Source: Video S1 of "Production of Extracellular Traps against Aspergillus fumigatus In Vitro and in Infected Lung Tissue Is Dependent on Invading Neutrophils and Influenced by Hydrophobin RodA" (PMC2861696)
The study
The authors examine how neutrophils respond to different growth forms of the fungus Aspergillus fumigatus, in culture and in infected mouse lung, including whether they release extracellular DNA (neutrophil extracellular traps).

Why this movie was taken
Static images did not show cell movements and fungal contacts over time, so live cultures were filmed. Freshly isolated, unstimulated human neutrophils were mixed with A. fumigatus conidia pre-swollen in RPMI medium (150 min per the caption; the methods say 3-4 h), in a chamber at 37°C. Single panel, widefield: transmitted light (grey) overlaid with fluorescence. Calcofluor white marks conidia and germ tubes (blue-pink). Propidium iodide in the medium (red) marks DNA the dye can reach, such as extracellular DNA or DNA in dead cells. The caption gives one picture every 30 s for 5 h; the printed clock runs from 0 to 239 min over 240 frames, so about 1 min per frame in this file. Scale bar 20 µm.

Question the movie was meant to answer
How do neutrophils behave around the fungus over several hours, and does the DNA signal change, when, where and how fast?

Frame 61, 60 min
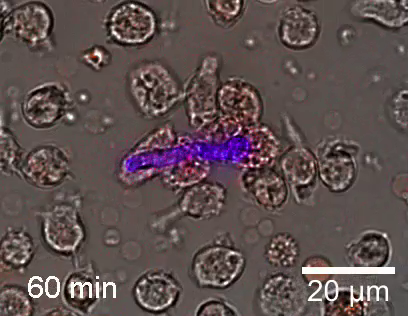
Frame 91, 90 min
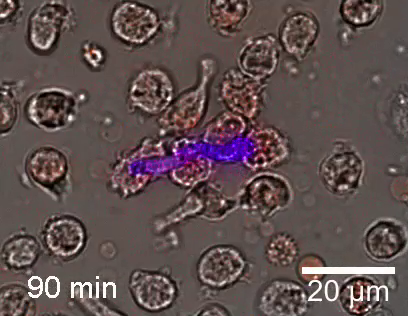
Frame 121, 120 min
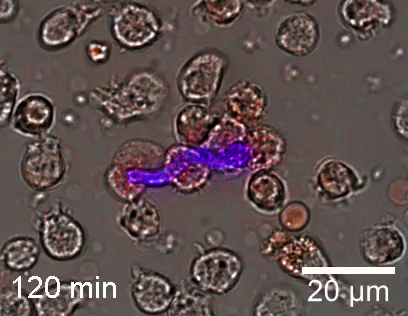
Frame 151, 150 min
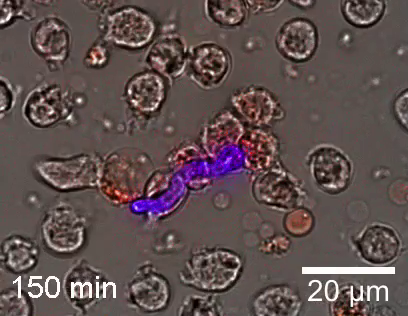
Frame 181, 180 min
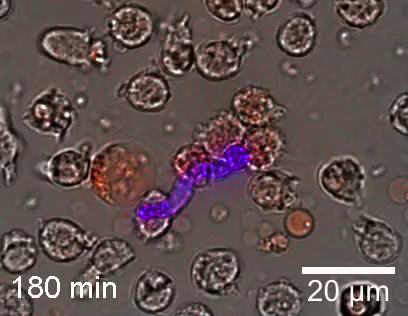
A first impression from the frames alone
Both apex occupants become ragged after prolonged tip contact; the first goes on to fail. Seen: the first cell caps the apex from about 45-60 min, ruffles strongly by 90 min, gathers at 95-105 min and blebs at 117 min. The replacement encases the apex from about 165-170 min and is ragged by about 224 min, without swelling before the movie ends. Jacket cells elsewhere on the same fungus do not balloon. Inference: the apex may be an especially damaging site, through secreted products, exposed ligand or sustained frustrated engulfment. Two cells are very few, and the second also lies under the DNA cloud.

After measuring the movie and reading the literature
Ragged neutrophils are not specific to fungal tip
Two white blood cells that wrapped the tip of one fungal filament turned ragged and one of them swelled and released DNA, but cells at the opposite, spore end also turned ragged, so this single movie cannot show that the tip is especially damaging.

The tests that would settle the claim, failure rate by contact position at matched dwell and killed or coated filaments, cannot be run on one filament with five contacting cells. What can be checked speaks mostly against a special tip.

The first tip cell did not arrive at 45-60 min. It lies along the shaft at frame 1 and its rim reaches the tip by about frames 15-29. It is smooth until about 76, spiky from 81-86, gathers onto the tip at 94-104, sheds blebs while another neutrophil touches it, and balloons from about 114-120. It slides off by about 141 and bursts at frame 191, when its red signal doubles in one frame.

The replacement lands on the subapical shaft at about 125-127 and covers the tip at about 163-169. It stays smooth for about 30 min, loosens at 200-210, after the neighbour's burst, and is ragged and slipping off by 220-240. Its raggedness cannot be separated from the burst.

Raggedness is not confined to the tip: 2 of 2 conidium-end cells and a satellite cell docked on them are clearly spiky at 205-240, outside the red cloud. A noisy edge measure agrees: 0.50-0.55 um for ragged tip cells, 0.51-0.64 for the right conidium cell late, 0.44-0.72 for the satellite. In Video S10 a knobbly neutrophil sits at the conidium end of a germling whose tip is bare. The germ tube stays 29.4-30.9 um long, so this apex is not elongating; whether the fungus is alive is unknown.

Three results go against my reading. The only cell to balloon, 1 of 5, was a tip cell. It was strongly spiky well before the conidium-end cells clearly were. And the one shaft cell stayed smooth until about frame 224 (0.25-0.34 um at 150-224), so contact time alone does not explain raggedness; since it lay under the cloud too, the cloud alone does not either.

The paper reports that filaments too large to swallow are ensheathed, that NET release begins with enlargement and ends in a burst, and that only a minority do so. Fig 3B shows swollen cells away from tips. Swelling then rupture is established, and attachment at tips and along hyphae is published. I found no test of neutrophil survival by contact position in the passages and abstracts searched; Figs 2 and 7 were not opened.

Seen: shape changes and their order. Untested: every cause. Most likely this is ruffling of filament-bound neutrophils plus one ordinary NETosis-like event.

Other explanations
1. Apex is an especially damaging site. FOR: the single failure and the earliest strong spikes were at the tip; the long-lived shaft cell stayed smooth. AGAINST: 3 ragged cells off the tip; no growth; second cell smooth about 30 min on the tip and never swells. About 12%.
2. Second cell roughened by the neighbour's burst, DNA or proteases. FOR: smooth until the burst at 191, loosens at 200-210. AGAINST: the shaft cell, also under the cloud, stays 0.32-0.34 at 195-224 and roughens only on 3 late frames; conidium-end cells roughen outside the cloud. About 35% as a contributor for this one cell, not exclusive of the main explanation.
3. First cell harmed or trimmed by the neutrophil touching it at 94-111. FOR: timing. AGAINST: spikes precede this contact (frames 81-92). About 10% as main cause.
4. Display sharpening artefact. Halos exaggerate edges, but smooth free cells appear in the same frames. Under 5%.

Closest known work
Nearest opened: PMC5261818 (passages): A. fumigatus hyphae with human neutrophils at single-cell resolution; neutrophils attach to tip and along the length, NETosis on hyphae. Differs: passages read give fungal outcome, not neutrophil survival by contact position.
PMC2861696 (source, passages): same cell swelling and bursting.
PMC6138659 (opened, passages): chromatin swelling, cell rounding, membrane rupture; same sequence, but PMA, LPS or ionophore, and no fungus.
PMC5897098 (abstract only): frustrated phagosomes on Candida hyphae in macrophages.
PMC10626426 (abstract only): candidalysin from Candida hyphae triggers NET-like structures.
Left as new: only the untested idea that tip contact hastens failure, resting on 1 failure.

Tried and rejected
Gradient boundary tracing and a wide texture mask failed: traces jumped or ran several pixels outside cells. The tighter threshold recovers the rise seen in both tip cells but draws spurious spikes, drops many frames and overrates the smooth early cell. PI in the second cell cannot be separated from the cloud. Scoring was not blind. The shaft cell's identity across about frames 125-156, as it shifts from lower to upper side, is inferred. Video S10 tips were too crowded. One NETosis kinetics paper was not in the open collection.

